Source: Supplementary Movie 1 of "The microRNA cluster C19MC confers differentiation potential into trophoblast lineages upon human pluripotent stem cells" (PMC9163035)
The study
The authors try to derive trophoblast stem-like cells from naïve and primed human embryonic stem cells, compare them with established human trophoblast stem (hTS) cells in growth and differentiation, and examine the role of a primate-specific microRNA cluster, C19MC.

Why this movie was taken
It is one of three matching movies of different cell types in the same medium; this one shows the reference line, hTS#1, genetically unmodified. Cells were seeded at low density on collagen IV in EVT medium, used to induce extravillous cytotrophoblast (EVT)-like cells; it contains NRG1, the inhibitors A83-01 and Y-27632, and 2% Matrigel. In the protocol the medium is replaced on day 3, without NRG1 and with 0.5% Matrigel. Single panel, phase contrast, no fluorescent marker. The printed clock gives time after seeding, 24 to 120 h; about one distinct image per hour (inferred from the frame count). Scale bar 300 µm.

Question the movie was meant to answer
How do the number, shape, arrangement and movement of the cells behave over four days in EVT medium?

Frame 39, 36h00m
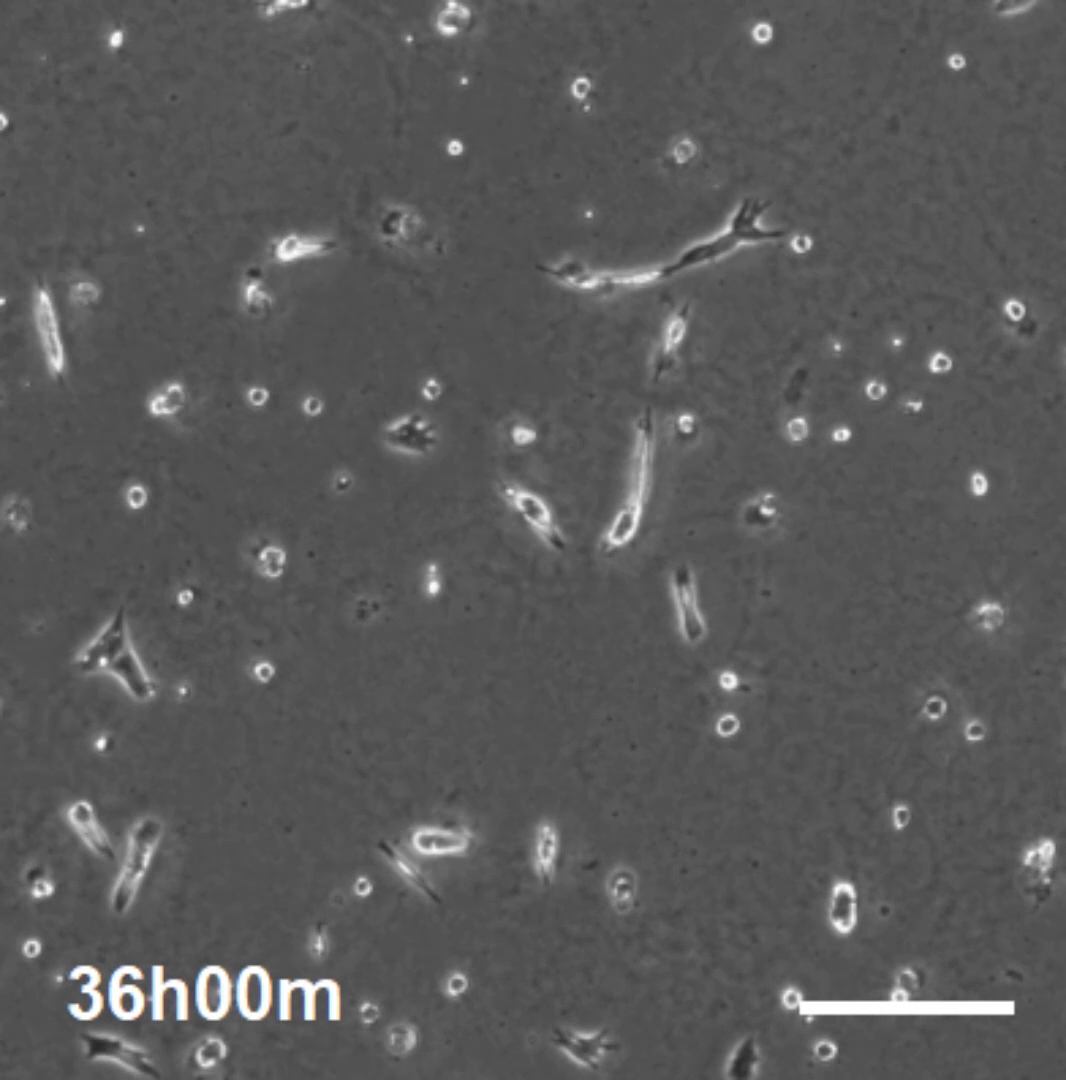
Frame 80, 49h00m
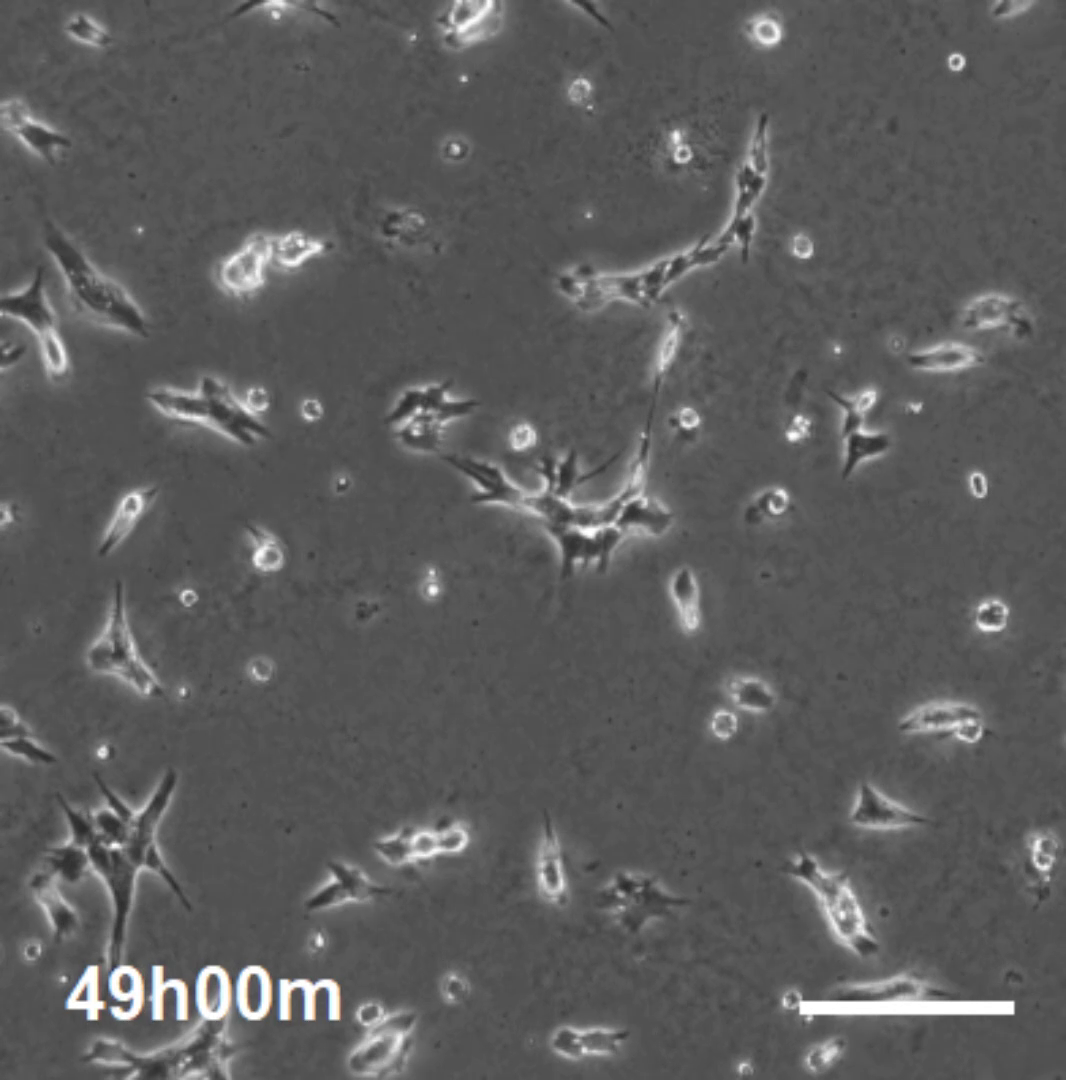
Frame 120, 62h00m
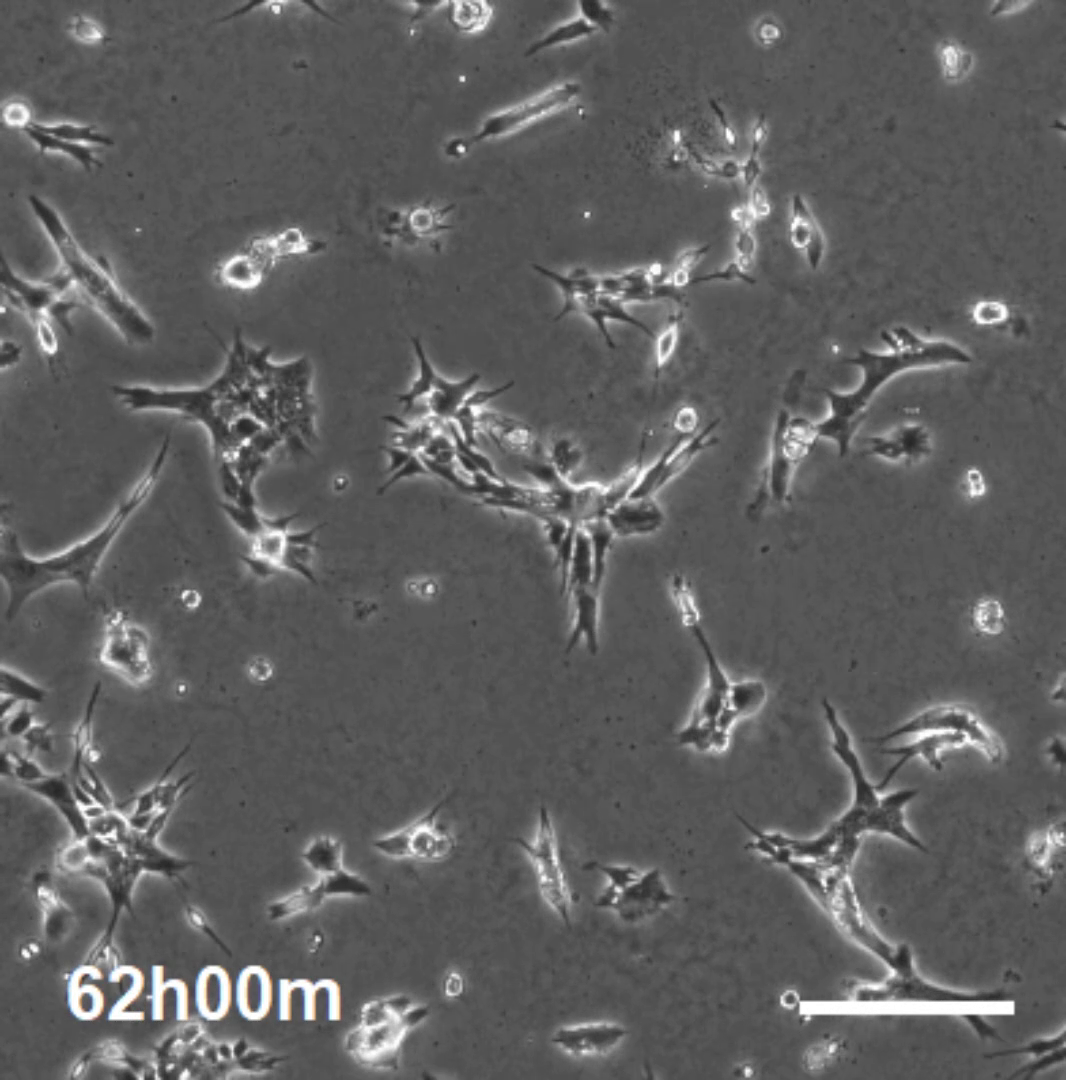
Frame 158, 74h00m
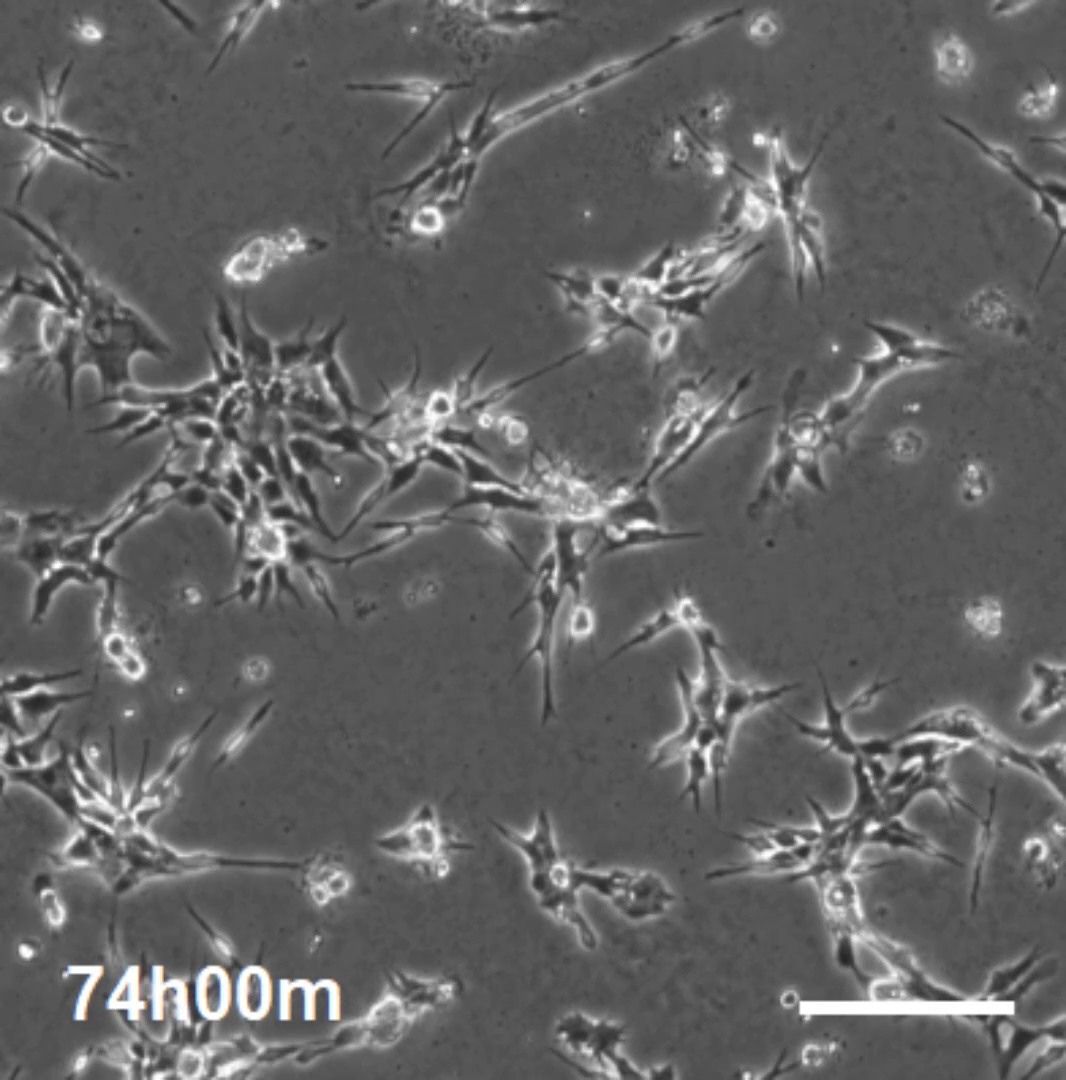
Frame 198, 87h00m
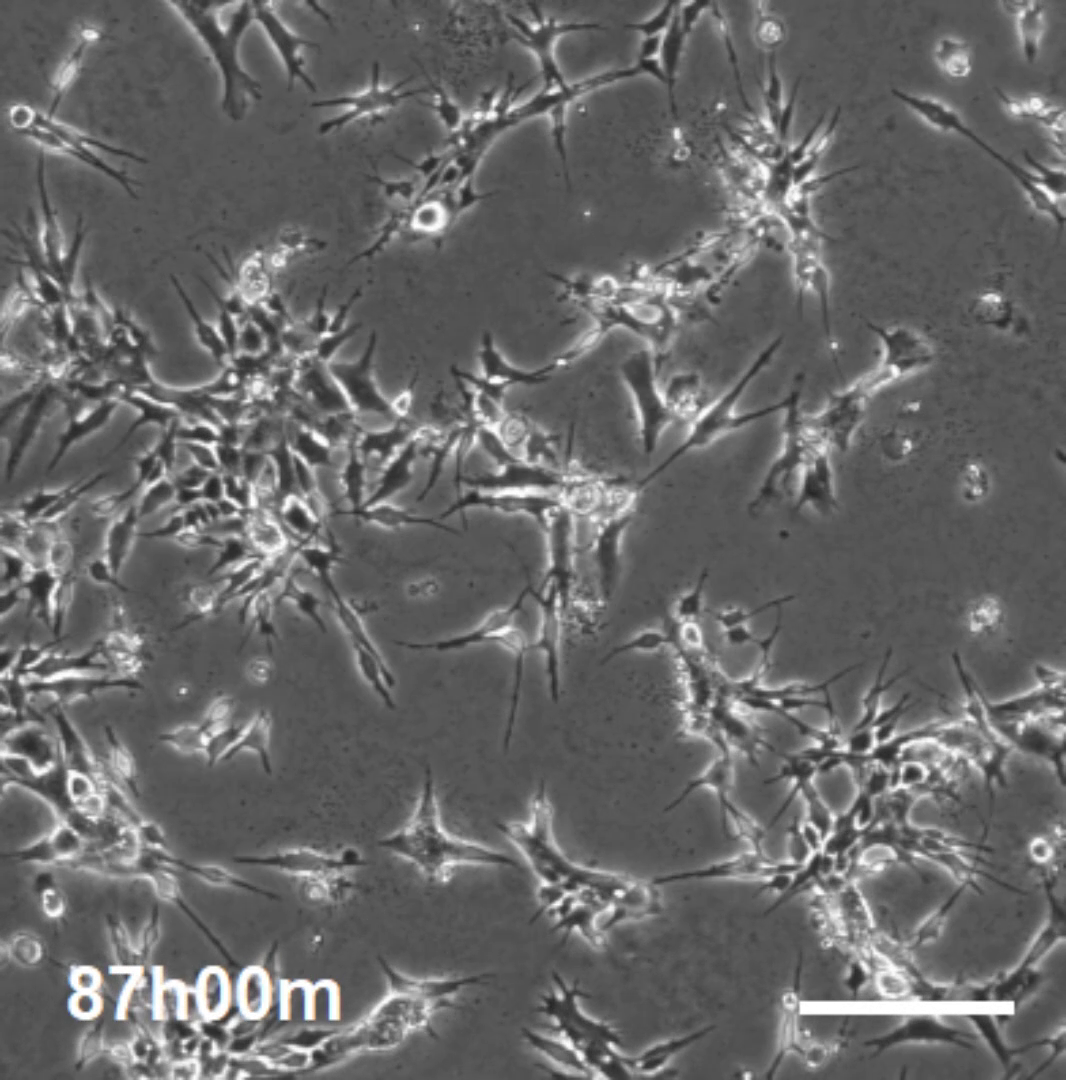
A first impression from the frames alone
More cells come out of the left sheet than were seen going in. Frames: at about 51-56 h the sheet assembles from roughly four visible bodies. At 56-62 h it is one continuous granular sheet with poor internal borders. By about 66-70 h around a dozen dark tapered cells stand apart. My note explained this as loosening of cells already packed there, but that conflicts with the few bodies seen entering. One division each would not be enough, and no wave of rounding is seen. Inference: the starting bodies may have been small clumps, divisions may have been missed at hourly sampling, or the sheet may have held multinucleate cells that later split by traction. Background knowledge: ROCK contributes to cleavage-furrow contraction, so Y-27632 could leave daughters connected or nuclei unseparated for hours.

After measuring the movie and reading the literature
Cell sheet's extra cells mostly ordinary growth
A patch of placental stem cells seems to release more cells than entered it, mostly because some starting bodies were clumps, others joined unnoticed and divisions are easily missed, though one star-shaped cell in a sister movie did go straight from one outline to many lobes.

What is missing comes first: nuclei are unlabelled, so the claim that more cells leave than entered cannot be tested as a nuclear count, and no division inside this one sheet was followed to two daughters.

The appearance is real. A few outlines at 51 h become a granular sheet at 56-62 h and many tapered cells by 66-70 h. But outlines are not cells. Of three founders, one is a clump showing two lobes at 42-45 h and at least three at 48-49 h. At least two later inputs were missed: a southern body that bridges in at 59-60 h and shows six or more cells or processes, and an eastern cell at 66-67 h. Most of the apparent rise comes before the loosening. Sheet-region area doubles between 51 and 60 h, too fast for division alone, so spreading must contribute.

Are ordinary divisions available? I viewed the 12 strongest one-frame bright events in each of two movies. In Movie 2, 2 of 12 are clear divisions into two bodies and one more is likely. In Movie 1, 5 of 12 round and re-spread, and one, in a neighbouring cluster, probably gives two cells. Rounding lasts about one frame, so absence of a visible wave means little. The paper's growth curve implies about 17 h doubling, though in maintenance medium.

Some measurements go against a simple account. Only 11-13 of 23-26 round bodies in Movie 1 enlarge more than 1.2-fold and 4-5 shrink; one founder shrinks back after enlarging. Movie 1 differs from primed-derived cells but not from naïve-derived cells, and naïve versus primed is significant at only one of three thresholds. Most importantly, one Movie 2 body, a single ring at 30 h, holds one smooth star outline for about 20 h, touches a neighbour, rounds as one large body at 61 h and emerges with at least three lobes at 62 h and many by 63-65 h. A multinucleate or multipolar division would look like this; so might a cryptic clump or cells joining at contact. It is one case.

I therefore keep clumping, unseen input, spreading and missed divisions as the explanation for this sheet (about 78%) and allow about 15% for a substantial multinucleate contribution. Traction-driven splitting was not seen. Y-27632 causes multinucleation in Xenopus cells at 100 µM, against 2.5 µM here.

Growth into colonies before single mesenchymal cells appear is already reported (PMC10176266). Fig. 5g shows Hoechst-stained EVT endpoints of other lines, too coarse to settle it. A nuclear reporter at 5-10 min intervals, applied first to star-shaped cells, would decide.

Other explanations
(a) Loosening of packed cells alone, no division: about 0.06. For: compartments visible by 58-59 h. Against: area keeps rising and rounding events occur.
(b) Multinucleate or incompletely divided cells that later separate, as a main contributor: about 0.15, raised after a counter-example. For: in Movie 2 a body with a single ring at 30 h keeps one smooth three-pointed outline from 33 to about 54 h, longer than one 17 h doubling, touches a neighbour from about 55 h, rounds as one large ring at 61 h, shows at least three lobes at 62 h and a many-lobed granular patch at 63-65 h. That is one case (1 of 2 Movie 2 bodies examined), and it resembles a multipolar or multinucleate division. Also, Y-27632 at 100 µM makes Xenopus cells multinucleate on one dish type, and their nuclei divide together. Against: neighbour contact could have added cells; hidden borders are possible; dose here is 2.5 µM; Movie 2 has 2 clear ordinary divisions. Splitting by traction, the first reader's mechanism, was not seen in any event viewed; this case rounds first.
(c) Splice or image artefact: about 0.01.

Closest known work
Nearest: PMC10176266 (opened at passages): hTS cells induced toward EVT first proliferate into epithelial colonies and single mesenchymal cells appear by day 6. Same order; differs in laminin-111 and in not following single sheets. What is left as new is the hourly detail of one sheet, and the single star-shaped cell in Movie 2, which is unexplained.
PMC6200260 (opened at passages): proximal column trophoblasts are mitotic, HLA-G+ EVTs endoreplicate without mitosis; no cell splitting in the passages read.
PMC6412785 (opened at passages): Y-27632 100 µM, Xenopus cells, multinucleation by division without cytokinesis; multinucleate cells divide again with all nuclei together. Differs in species, dose, dish.
PMC8446284 (search opening only): EVT polyploidy.

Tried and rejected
Automatic cell counts in the sheet: parameter-dependent and over-splitting, timing only. Connected-component area: merges with neighbours after 60 h. Body tracking after contact: switches identity. First three-movie diameter run returned no output, rerun as a check. Raw transient-event totals (148, 146, 36 in Movies 1-3): not a division count, since many Movie 1 and 2 events are moving spindles and the Movie 3 events were not viewed. Spindle W as a division: not followed. Segmented area of the Movie 2 star after 44 h: segmentation breaks, images used instead. My earlier 24 h volume estimate of cell equivalents is dropped: halo-inclusive diameters do not support it.

